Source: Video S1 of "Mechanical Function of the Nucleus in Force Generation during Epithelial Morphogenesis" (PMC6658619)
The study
The authors study how epithelial cells that undergo programmed cell death in the developing Drosophila leg produce mechanical force while the tissue folds. They image leg discs dissected at the white pupal stage and kept in culture, using live confocal microscopy, genetic knock-down and laser cuts.

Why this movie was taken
It is part of the basic description of apoptotic cells without a knock-down. It is a single-panel sagittal (side) view of the leg epithelium that includes an apoptotic cell. Cyan is α-catenin, a component of adherens junctions, which lie near the apical surface; the apical side appears to be at the top (inferred from this marker). Red is non-muscle Myosin II. Strong overlap of the two may look white. The printed clock runs from -08:45 to 12:15, apparently min:s, about 1 min 45 s between frames; time zero is not defined for this movie. No scale is given.

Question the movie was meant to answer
How are Myosin II and adherens junctions distributed relative to each other over time in a dying cell, and what, if anything, happens to the apical surface of the epithelium?

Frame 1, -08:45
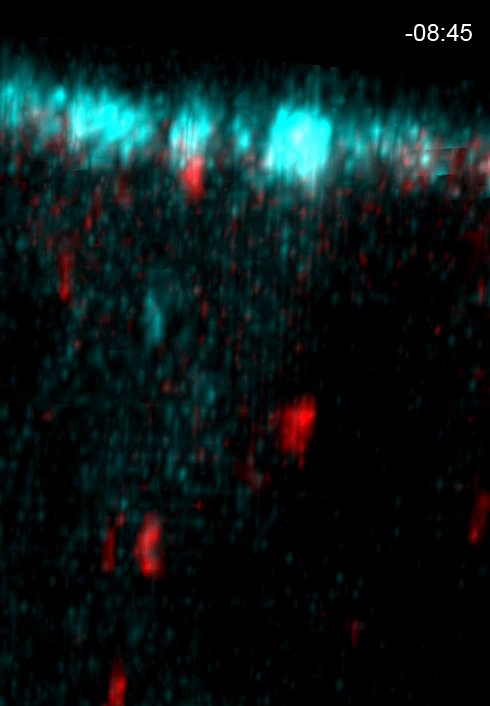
The leg disc is a single layer of tall, tightly packed epithelial cells, joined near their apical ends by adherens junctions. There, α-catenin couples the cadherin complex to actin, so that tension made by Myosin II in one cell is passed to its neighbours. In healthy cells of such epithelia, much of the Myosin II works close to this junctional belt. Earlier work on this tissue showed that dying cells in the prospective fold pull transiently on the apical surface before they fragment. This movie asks how a dying cell arranges its motor and its adhesion machinery, and whether the surface yields.

At this point the apical surface is nearly straight, with no local dip, so no strong inward pull is evident. The α-catenin forms a continuous but uneven apical band, with denser patches that are probably junctions clustered or seen edge-on. Just beneath one of the smaller patches, Myosin II is concentrated in a compact mass touching the junctions; this is a candidate for the dying cell, though one frame cannot prove it. Farther basally, a faint elongated α-catenin body and several separate Myosin II masses lie within the tissue. They could be contractile pools or remnants of other dying cells, and nothing visible yet links them to the surface.

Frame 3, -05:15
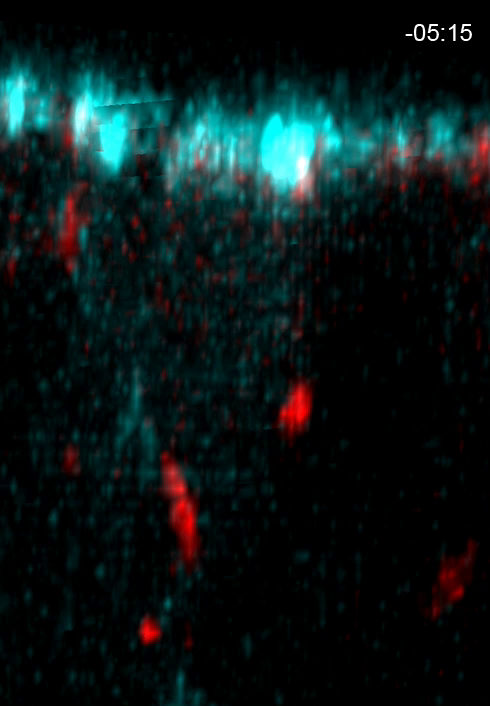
The Myosin II mass under the smaller junction patch did not last, so it now looks like a brief contractile pulse, or a structure that left this optical section, and no longer the best candidate for the dying cell. At -07:00 a broken Myosin II column along the apico-basal axis lay slightly to one side of where the mass had been, off the centre of that patch; whether the mass stretched into it or another structure came into view cannot be told. No comparable column remains there at -05:15.

The densest α-catenin patch has persisted throughout, and Myosin II now overlaps its basal edge on one side, more sharply than at the start. Motor meeting dense adhesion is where contraction could be passed to neighbours, so this may be an apoptotic cell beginning to recruit Myosin II to its junctions, although ordinary junctional Myosin could look the same. A deeper Myosin II mass below it stays almost in place, with no visible strand joining the two. Other basal masses change shape and position.

The apical surface shows no clear dip, so any pull is still too weak, or not yet connected well enough, to deform it.

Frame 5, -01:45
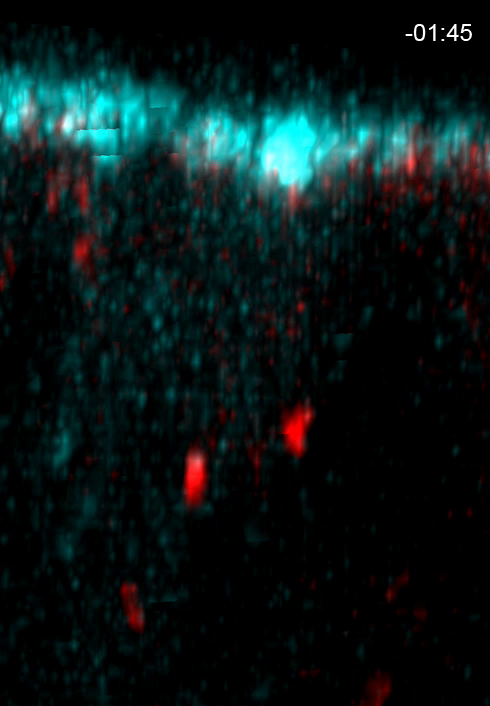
The adhesion-rich spot persists while much of its surroundings turn over, which moderately favours it as the apex of the dying cell. The other dense α-catenin patch was still strong at -03:30 and has loosened into the general junctional band at -01:45, perhaps through junction remodelling or because it shifted out of this section. One frame cannot show whether that loss will last, so persistence alone does not identify the dying cell. The surviving patch remains compact and broad, so its apex has not clearly constricted. Myosin II overlapped its centre and basal part at -03:30 and now sits mainly at its basal tip, so the motor stays in contact with the junctions but has not built up steadily.

The deep Myosin II mass beneath it also persists, shifting only slightly basally. Between the two lie only sparse Myosin II specks. These could be an early cable assembling along the apico-basal axis, but they barely exceed background. Other basal masses shorten, appear or vanish within one or two frames, as expected of short-lived pools or mobile bodies crossing the section.

The apical surface keeps its gentle slope without a clear local dip, so no effective pull is evident yet.

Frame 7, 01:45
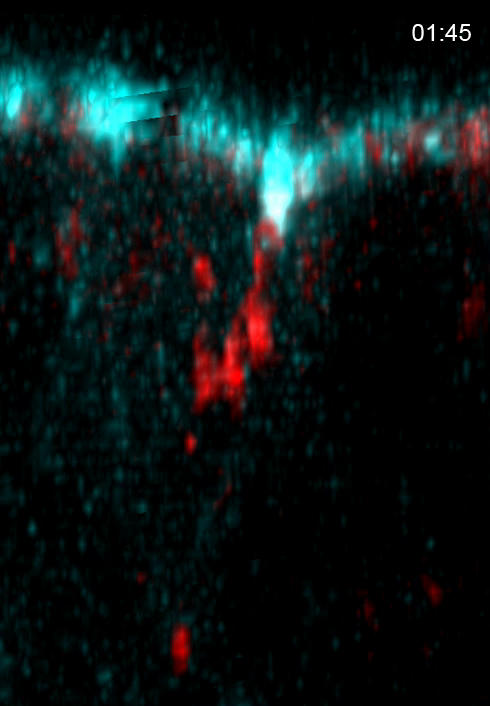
The dying cell now constricts its apex and appears to pull on the apical surface. At 00:00 the adhesion-rich spot had already narrowed by almost a third, Myosin II was concentrated in its basal half and sent a thin strand basally from its tip, and the apical band had begun to slope down to it from both sides, while new Myosin II pools appeared deeper. By 01:45 the strand is thicker and runs almost continuously into a branched group of pools, forming an apico-basal cable-like structure anchored at the junctions. The α-catenin patch is narrower still and stretched basally, and the dip is clearer. The other α-catenin patch is dense again but has no such strand or dip, so the match of adhesion, Myosin II and deformation singles out the dying cell better than adhesion alone.

Narrowing, Myosin II build-up and the first dip appear within the same interval, so their order is unresolved. In this tissue, apex shrinkage is known to precede an apico-basal actomyosin pull (PMC10372408); here the dip grows as the strand thickens, as expected if contraction pulls on shared junctions, although timing cannot prove force. A basal anchor is presumably needed, but none is visible. The long-lived deep mass, still separate at 00:00, is no longer at its old site; it may have joined the cable or left the section.

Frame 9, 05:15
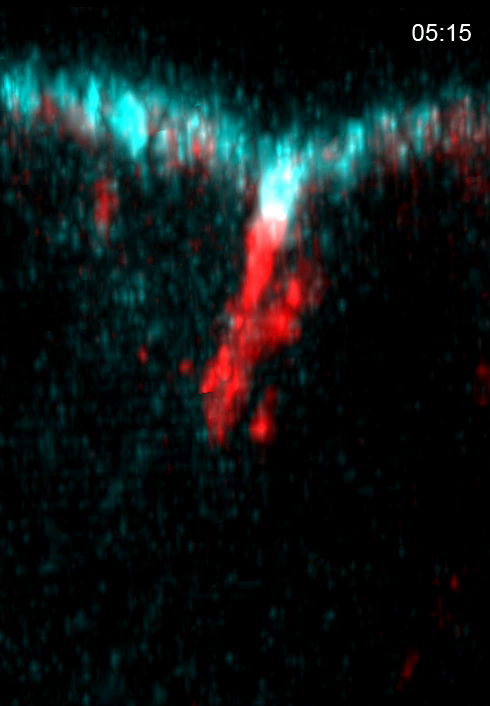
The dying cell has consolidated its Myosin II into a robust apico-basal cable and is holding the apical surface in a fold. At 03:30 the branched pools gave way to one continuous, tapering strand reaching deeper than before, with a separate pool beside it. By 05:15 it is slightly shorter, by about a tenth, but thicker, with a side branch where that pool had stood, as expected if the cable contracts while recruiting or fusing with nearby Myosin II; part of it leaving the section could also shorten it.

Myosin II has also spread through the α-catenin patch: it overlaps most of it at 03:30 and 05:15, against well under half at 01:45, so motor and adhesion are more closely coupled than before. The dip is now a clearer V, but since 03:30 the patch has not moved appreciably deeper despite the added Myosin II. Pull may therefore be nearly balanced by resistance from neighbouring cells.

Nothing labelled holds the cable's basal end. In this tissue, such cables are known to connect the apical surface to an apoptotic nucleus that is anchored basally by F-actin (PMC8681862), so an unseen nucleus is the likely anchor here. The small, far-basal Myosin II body disappeared by 03:30 while the dip persisted, making it an unlikely anchor.

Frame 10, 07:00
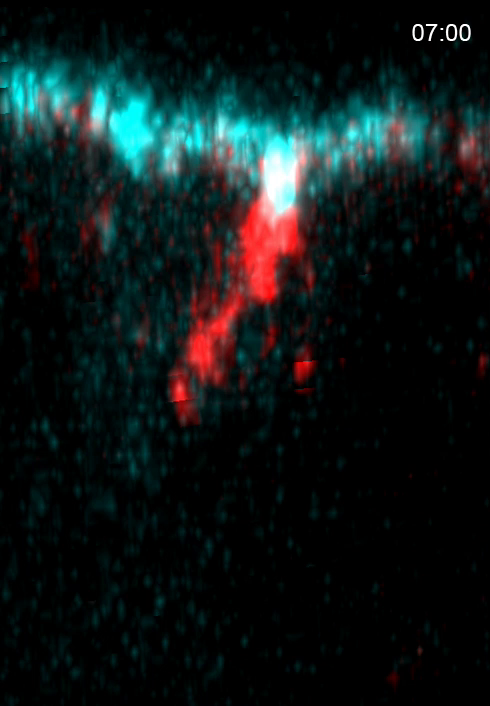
The dying cell's cable is coming apart basally while Myosin II gathers against the junctions, and the pull on the apical surface seems to be easing. Just below the α-catenin patch, Myosin II now forms a thick, compact block. Farther basally the cable narrows to a thin neck and ends in loosely connected pools that lie less deep than the cable's end did, and the side branch is almost gone. The total Myosin II signal of the cell is essentially unchanged, so the motor has been redistributed, not lost. Myosin II still overlaps most of the patch, so it has not detached from adhesion.

The sharp V has become shallower because the apical surface beside the patch has risen on both sides, and the patch sits slightly more apically. A weakened basal link would explain this: the apical actomyosin could stay contractile yet lose what it pulls against, letting the tissue partly recoil. Dying cells in this tissue are known to detach first on the basal side (PMC10372408), which fits, but detachment itself is not visible here. The basal part tilting out of this section could also thin the cable. The cell has not visibly fragmented, and one interval cannot show whether the release will last.

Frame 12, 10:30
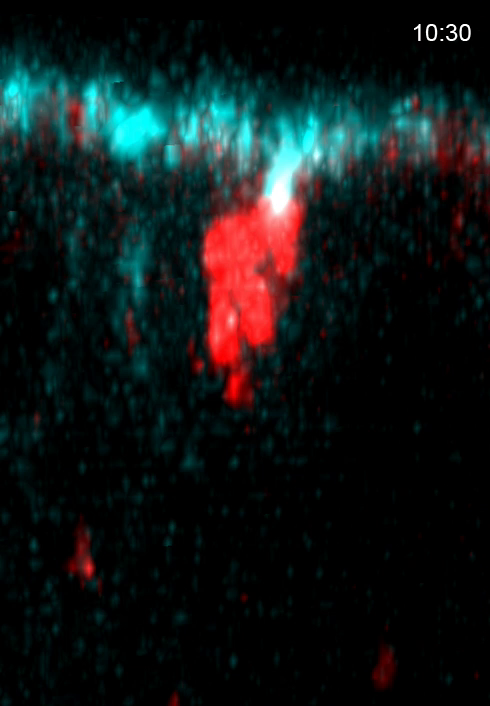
The dying cell is probably rounding up and blebbing beneath the apical surface, so its Myosin II no longer has the form of a cable, though it stays attached to the junctions. At 08:45 Myosin II fills several rounded, sharply bounded lobes, some side by side. By 10:30 they are packed into one broad, still lobed body just below the α-catenin patch, with at least a third more Myosin II signal than at 07:00 and a basal end no deeper. Dying leg cells are known to pull on the surface, then bleb and fragment near the apical side because they detach basally first (PMC10372408), and another unperturbed control in this study forms a similar lobed body after its dip. Contractile pools merging could look alike, because no membrane or death marker separates the two here.

The patch has become a narrow, tilted stalk, with Myosin II overlap concentrated at its basal tip, suggesting that the junctions may still be under tension. Yet the apical surface keeps only a shallow dip and the tip is no deeper, so Myosin II amount does not simply set fold depth. Probably the motor now compacts and blebs the cell itself instead of pulling the surface against a basal anchor. Small far-basal Myosin II bodies show no link to it.

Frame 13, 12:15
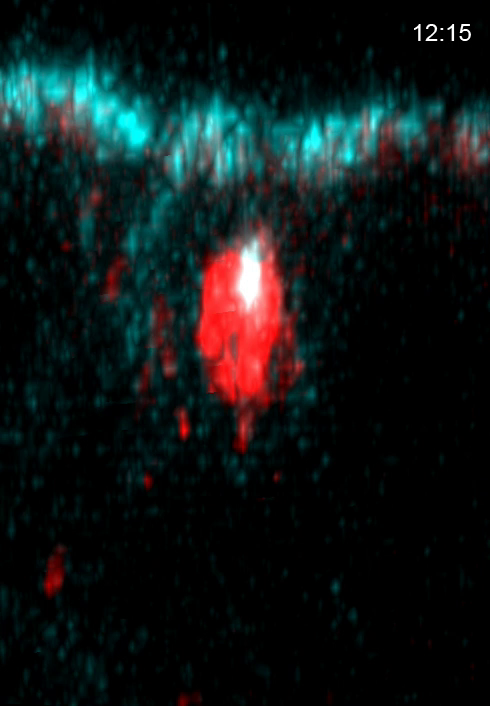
The dying cell now appears to have separated from the apical surface, taking a remnant of its junctions with it. The α-catenin stalk that reached the apical band at 10:30 is now a compact body well below it, embedded in the apical part of the Myosin II mass, with no bridge standing out from the general tissue signal. The apical band spans the site, but above the departed cell it is only about half as bright in α-catenin as on either side. Neighbours have therefore probably begun to close over the departing apex with junctions not yet at full density, although a link outside this section could survive.

The Myosin II mass moved basally and became a smoother oval, while the α-catenin moved about twice as far and sank into it. Contraction drawing the adhesion remnant inward would explain this, with the stretched stalk at 10:30 being a link close to failing; pushing by closing neighbours could contribute. The basal direction fits earlier work in this tissue, where apoptotic fragments form apically, then move basally and are engulfed, probably by neighbours (PMC10372408).

A broad, shallow depression persists without the visible link, so the tissue may partly retain the deformation or be held by neighbours' tension. Small Myosin II pieces beside the mass may be early fragments.

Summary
In the leg epithelium, adherens junctions link neighbouring cells near their apices, so a dying cell that contracts while still attached can pull on the shared surface. From -08:45 to -01:45, the probable dying cell kept a broad, dense α-catenin patch at its apex with only a little Myosin II at its basal edge, and the surface showed no clear local dip. At 00:00 the patch narrowed, Myosin II concentrated in its basal half and the surface began to dip, all within one interval; by 01:45 Myosin II extended basally as a cable-like structure. At 03:30 and 05:15 the cable was robust and Myosin II overlapped most of the patch, with the clearest V at 05:15. At 07:00 the cable thinned basally and Myosin II gathered under the junctions without changing in total, while the surface rose on both sides of the patch. By 08:45 to 10:30 Myosin II filled a lobed body, probably the compacting, blebbing cell, still joined to a thin junctional stalk. By 12:15 this body lay deeper with an α-catenin remnant inside it, apparently detached beneath an apical band that was weaker just above it. Actomyosin pulling through retained junctions would explain the sequence, but force was not measured.

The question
The movie answers the question partly. Its distribution part is clear: Myosin II first touches the basal edge of the α-catenin patch (-05:15 to -01:45), then extends from it as an apico-basal cable (00:00 to 05:15) while spreading through most of the patch (03:30 to 07:00). It later gathers just beneath the junctions in a lobed mass (07:00 to 10:30) and finally surrounds an internalised α-catenin remnant (12:15). The apical surface goes from no clear dip at -01:45 to a first dip at 00:00 and a V at 05:15, then relaxes by 07:00 to a shallow depression that remains at 12:15. Cause is not settled: this is one cell in one section, without a death marker, a perturbation or a visible basal anchor.

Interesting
1. The fold is deepest with the extended cable at 03:30 to 05:15, yet shallower when the Myosin II mass is larger at 10:30. Cable geometry and basal anchorage may matter more than motor amount: such cables are known to end on a basally anchored nucleus (PMC8681862), and dying leg cells detach basally before fragmenting (PMC10372408). Confidence in the mismatch is moderate to high, in its cause low to moderate. Cutting the cable at different depths while imaging F-actin and the nucleus in 3D would test it.

2. The dense α-catenin patch precedes strong Myosin II accumulation by at least 7 minutes. Junction clustering might prepare a site for motor recruitment. Confidence is low, because a second dense patch, briefly weaker at -01:45, remains to the end without a cable or a V, so density alone is not enough, and a patch could belong to several cells. A caspase reporter with α-catenin, Myosin II and mosaic labelling, followed by α-catenin knock-down in single dying cells, would test it.

3. At 12:15 α-catenin persists with Myosin II inside the apparently detached cell, while the surface stays slightly depressed and its band is weak above the cell. The cell may tear away with its junctional material while neighbours close the gap and maintain the shape. Confidence is moderate for separation, low for maintenance. Whole-volume imaging with E-cadherin, and neighbour-junction cuts after detachment, would test both.

